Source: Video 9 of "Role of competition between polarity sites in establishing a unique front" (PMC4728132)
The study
The authors ask how Saccharomyces cerevisiae cells normally make a single polarity site, and so a single bud. They alter how fast polarity proteins exchange between membrane and cytoplasm and film polarization and budding.

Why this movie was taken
Some of the altered cells grow two buds at once, although DNA replication gives only two genome copies. The strain is an rsr1Δ rdi1Δ BEM1-GFP-CAAX diploid: it lacks the Rho-GDI Rdi1, and its Bem1 carries a polybasic-prenyl membrane anchor. HTB2-mCherry (histone H2B, red) marks chromatin, merged with DIC (grey), which shows mother and bud outlines; Bem1-GFP is not shown. Three panels, left to right, show three representative two-budded cells; neighbouring cells are also partly visible. Cells were filmed after release from hydroxyurea arrest. The printed clock (h:min:s) runs from 00:00:00 to 00:57:00 over 20 frames, about 3 min apart. No scale bar is shown.

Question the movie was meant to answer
When a cell has two buds, how is its chromatin distributed among the mother and the buds, and does this differ between cells?

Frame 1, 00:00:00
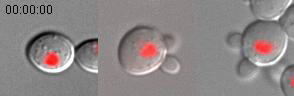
Budding yeast normally builds one polarity site: Cdc42-GTP gathers at one patch of cortex with help from the scaffold Bem1, and competing patches lose out as their proteins exchange through the cytoplasm. Here loss of Rdi1, which extracts Cdc42 from the membrane, and a membrane anchor on Bem1 should slow that exchange, so two sites can survive and both make buds; without Rsr1, the inherited landmarks no longer direct where they form. The nucleus divides without envelope breakdown, and one spindle with two poles is normally aligned by cytoplasmic microtubules so that one chromatin set enters the bud. With two buds, three compartments share two sets, and the movie asks which go without.

All three mothers are still before chromosome segregation: histone H2B marks a single compact mass in each, and none of the visible buds holds chromatin. The buds may belong to the cycle after hydroxyurea release, because in this study's film of two-budded mutants the released cells finish one division before forming two new sites. The middle cell has two small buds close together, with its nucleus on their side, perhaps already drawn toward the necks. The right-hand mother has two clear buds and a slightly elongated nucleus, too little to call anaphase. The left-hand mother shows no clear bud yet in this focal plane, so she is probably at an earlier stage.

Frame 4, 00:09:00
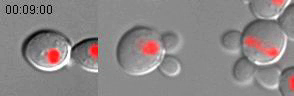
The right-hand cell has entered anaphase. Its chromatin stayed one mass through 00:06:00, shifting and tilting inside the mother, and by 00:09:00 it is two lobes joined by a thinner strand. A change within about 3 min fits the fast phase of anaphase: separase has presumably cut cohesin, and the elongating spindle is pulling the sister sets apart inside the intact nuclear envelope. Both sets are still in the mother. One lobe lies near the neck of the left bud, while the other points to the opposite cortex, away from the lower-left bud. The rounded body below the mother has come into clearer view, but whether it is her bud or a neighbour's is unclear. In other yeast studies, a spindle elongating wholly within the mother delays mitotic exit until a pole enters a bud.

The left and middle cells remain before anaphase. The middle nucleus stays beside the two necks, strengthening the idea that it is held there, probably by cytoplasmic microtubules. The left nucleus wanders without dividing.

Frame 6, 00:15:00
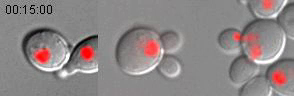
The right-hand cell is now delivering one chromatin set into a bud, and its second set is being redirected toward the other. The leading lobe reached the left bud's neck by 00:12:00, and by 00:15:00 a compact H2B spot lies just inside that bud, with fainter chromatin trailing through the neck into the mother. Between 00:12:00 and 00:15:00 the other lobe swung from the far cortex to the mother's edge beside the lower-left bud. A sweep that directed suggests pulling rather than spindle elongation alone: probably cytoplasmic microtubules from the second pole were captured at that bud, with dynein or Myo2-based transport supplying force. If this lobe enters too, the mother could be left without chromatin.

The rounded body below has moved away with the neighbouring cell, so it is probably not this mother's bud.

The middle nucleus stays undivided beside its two necks. The left nucleus, also undivided, shifts by about a fifth of its mother's width away from the neighbour, so it is not stably held at one site. At 00:12:00 and 00:15:00 a small nub lies on the left mother's upper shoulder and a small knob at her lower junction with the neighbour; these may be emerging buds, though the knob could belong to the neighbour.

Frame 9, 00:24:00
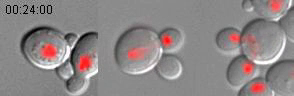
The right-hand cell has now sent part of one chromatin set into each bud, while a strand still links both to the mother. Its second lobe passes through the lower-left neck at 00:18:00, and by 00:21:00 each bud holds a compact H2B mass. This supports the idea that both spindle poles were pulled budward. The mother is not empty: a faint arc of H2B runs between the two necks and holds roughly a quarter of the cell's signal at 00:24:00. It could be trailing chromosome arms, late-segregating rDNA or histone in the stretched nucleus.

The middle cell segregates differently. Its nucleus stretches along the neck side by 00:18:00, one set enters the upper bud by 00:21:00, and the other retreats into the mother by 00:24:00, trailing a faint tail. The lower bud has none, probably because the second pole is for now engaged with the mother cortex.

The left nucleus remains undivided, but two buds are now visible beside its mother. The upper one enlarges from a tiny nub between 00:15:00 and 00:24:00, so these are probably young, growing buds, although the cells also shifted against each other. The rounded body below the right-hand mother received chromatin from the dividing neighbour, confirming it is the neighbour's bud.

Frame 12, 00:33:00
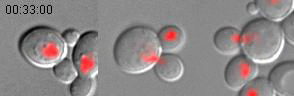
The middle cell's second chromatin set is now being pulled toward the lower bud, though little of it has passed. The set left the mother's interior by 00:27:00, reached the lower neck by 00:30:00 with faint H2B just beyond it, and by 00:33:00 is stretched through the neck with only about a tenth of its signal in the bud. Its retreat into the mother was therefore transient; cytoplasmic microtubules from that pole were probably captured later by the lower bud. The upper bud's set has lost its trailing link to the mother.

In the right-hand cell, the lower bud's set comes free while the left bud's set stays caught in its neck. The arc of chromatin in the mother clears from the lower neck by 00:30:00 and gathers as a brighter mass inside the left neck, still joined through it to the left bud's spot. The left neck has carried H2B in every frame since 00:12:00, so that set never wholly entered the bud. Its spot lies against the neck at 00:27:00, brightens by 00:30:00 and weakens by 00:33:00, so chromatin may be moving in both directions, or the focus may vary.

The left nucleus remains undivided while both buds enlarge, the lower more clearly, so bud growth continues before anaphase.

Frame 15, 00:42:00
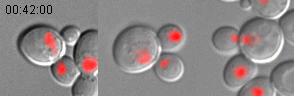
The left cell finally enters anaphase. Its nucleus is one mass near the bud side at 00:36:00, stretches through the lower neck by 00:39:00, and by 00:42:00 the lower bud holds a compact H2B mass. The other set stays in the mother, its bright end moved to her upper cortex and its tail trailing back toward the lower neck, as an elongating spindle would leave it. The smaller upper bud has none, so this is so far a nearly normal mother-bud division with one bud left out.

The middle cell's second set is not simply entering the lower bud. Chromatin feeds through the neck over about 9 min, and then by 00:42:00 the link fades to near background, leaving a small spot in that bud and a larger, more diffuse mass withdrawn into the mother. All three compartments now hold H2B. One genome's worth of chromatin is probably divided between them, about a quarter to a third in the bud, perhaps by opposing forces on one nucleus, though a thin bridge could remain unseen.

The right-hand cell's left-bud set still straddles its neck. More of it lies on the mother side at 00:36:00, and by 00:39:00 to 00:42:00 it has narrowed into two lobes joined by a weak strand. The lower bud's set rounds up, consistent with mitotic exit there.

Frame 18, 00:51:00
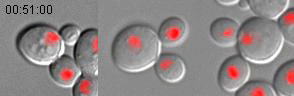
The middle and right-hand cells have now apparently each split one chromatin set between the mother and a bud. In the middle cell, the mother's mass leaves the lower neck and crosses toward her upper side by 00:51:00, while a smaller, dimmer H2B mass stays in the lower bud. Such independent movement makes a remaining bridge less likely. In the right-hand cell, the strand through the left neck, present from 00:12:00 to 00:42:00, is gone by 00:45:00; the bud's spot then moves inward while a separate mass stays in the mother. A nucleus held in a neck for about 30 min was thus divided there. Closure of the neck at cytokinesis may have severed these nuclei, which would leave both fragments with partial genomes, though H2B alone cannot show chromosome content.

Between 00:48:00 and 00:51:00 the middle cell's upper bud swings away from its sister bud, and both right-hand buds shift against their mother. Buds that pivot this freely have probably completed cytokinesis, within about 9 min of the chromatin links being lost.

The left cell's lower bud keeps its compact set. The mother's nucleus moves along her upper cortex away from the buds, then returns toward the upper neck by 00:51:00, perhaps through microtubule capture there. That bud still holds no chromatin.

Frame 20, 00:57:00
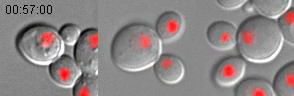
The cells have settled into their final chromatin distributions, with no further segregation over this interval. In the left cell, the mother's nucleus draws back slightly from the upper neck, so any capture there was brief. Its upper bud ends without chromatin, while mother and lower bud each hold a compact set of about equal H2B signal.

In the middle and right-hand cells all three compartments keep H2B. The middle mother's mass drifts back toward the buds while the dimmer lower-bud mass stays put, and the right-hand mother and left bud keep separate masses. This strengthens the view that these pieces are no longer joined. In each of these two cells one bud has a bright, compact mass, and the masses in the mother and other bud add up to about the same signal, shared roughly two to one. That is expected if one set stayed whole and its sister was split, though focus and display saturation limit the estimate. The middle upper bud and the right-hand lower bud keep pivoting against their mothers, as expected after cytokinesis.

Two buds on one spindle thus gave different outcomes: one bud left empty, or one nucleus apparently torn between compartments, probably leaving aneuploid fragments.

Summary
A yeast nucleus divides without envelope breakdown, on one spindle with two poles that cytoplasmic microtubules normally align between mother and single bud. Here slowed polarity-protein exchange probably let two buds form, so two chromatin sets faced three compartments. All three mothers began with one undivided H2B mass. The right-hand cell entered anaphase by 00:09:00 and sent part of a set into each bud by 00:21:00, but the mother kept roughly a quarter of the H2B. The lower bud's set came free by 00:30:00; the left bud's set stayed threaded through its neck from 00:12:00 to 00:42:00 and was in two pieces by 00:45:00. The middle cell sent one set into the upper bud by 00:21:00; the other entered the mother, then stretched into the lower neck at 00:30:00 to 00:39:00 and was divided between mother and lower bud by 00:42:00. Buds of both cells pivoted more freely from 00:51:00. The left cell, whose buds only became visible during the movie, divided at 00:39:00 to 00:42:00 between mother and lower bud, and its upper bud remained empty. Opposing microtubule forces and neck closure probably explain the splitting, but neither was imaged.

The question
Chromatin distribution differs between cells. In the left cell, mother and lower bud each receive a compact mass of similar signal and the upper bud receives none (00:42:00, 00:57:00). In the middle and right-hand cells, all three compartments end with H2B: one bud holds a bright mass, while the mother and other bud hold smaller or fainter masses that together roughly equal it, apparently pieces of one set (00:42:00, 00:45:00, 00:57:00). No mother ends empty, although both sets in the right-hand cell headed into buds. The movie answers clearly that distribution varies, but only partly what each compartment inherits: H2B does not show chromosome content, three chosen cells give no frequencies, and viability was not followed.

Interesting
First, a nucleus can change destination after anaphase. The right-hand cell's second lobe swings to a bud by 00:15:00, and the middle cell's second set enters the mother, then a bud neck. Buds probably compete to capture a pole. I am confident of the movements, less of the cause. Imaging Spc42 and tubulin, with and without dynein or Kar9, would test it.

Second, chromatin spans the right-hand cell's left neck for about 30 min and the middle cell's lower neck for about 9 min before each link is lost. Cytokinesis may cut the nucleus; alternatively, it pinches apart earlier. In other yeast work, chromatin bridges delay the last step of cytokinesis but can be damaged if that delay fails (PMC12577367). I am moderately sure that both sets split. Filming Myo1, a nuclear-envelope marker and tagged chromosomes would show when, and what each piece inherits.

Third, the left cell leaves its smaller bud empty. Bud size could bias capture, but the right-hand cell's smaller left bud received chromatin first, so I am unsure. This cell also divides about 30 min later on the clock than the right-hand cell, most simply because its buds were younger when filming began; the panels may not share a biological starting point, and a checkpoint delay is not needed to explain it. Scoring many cells for bud size, timed from bud emergence, would help.

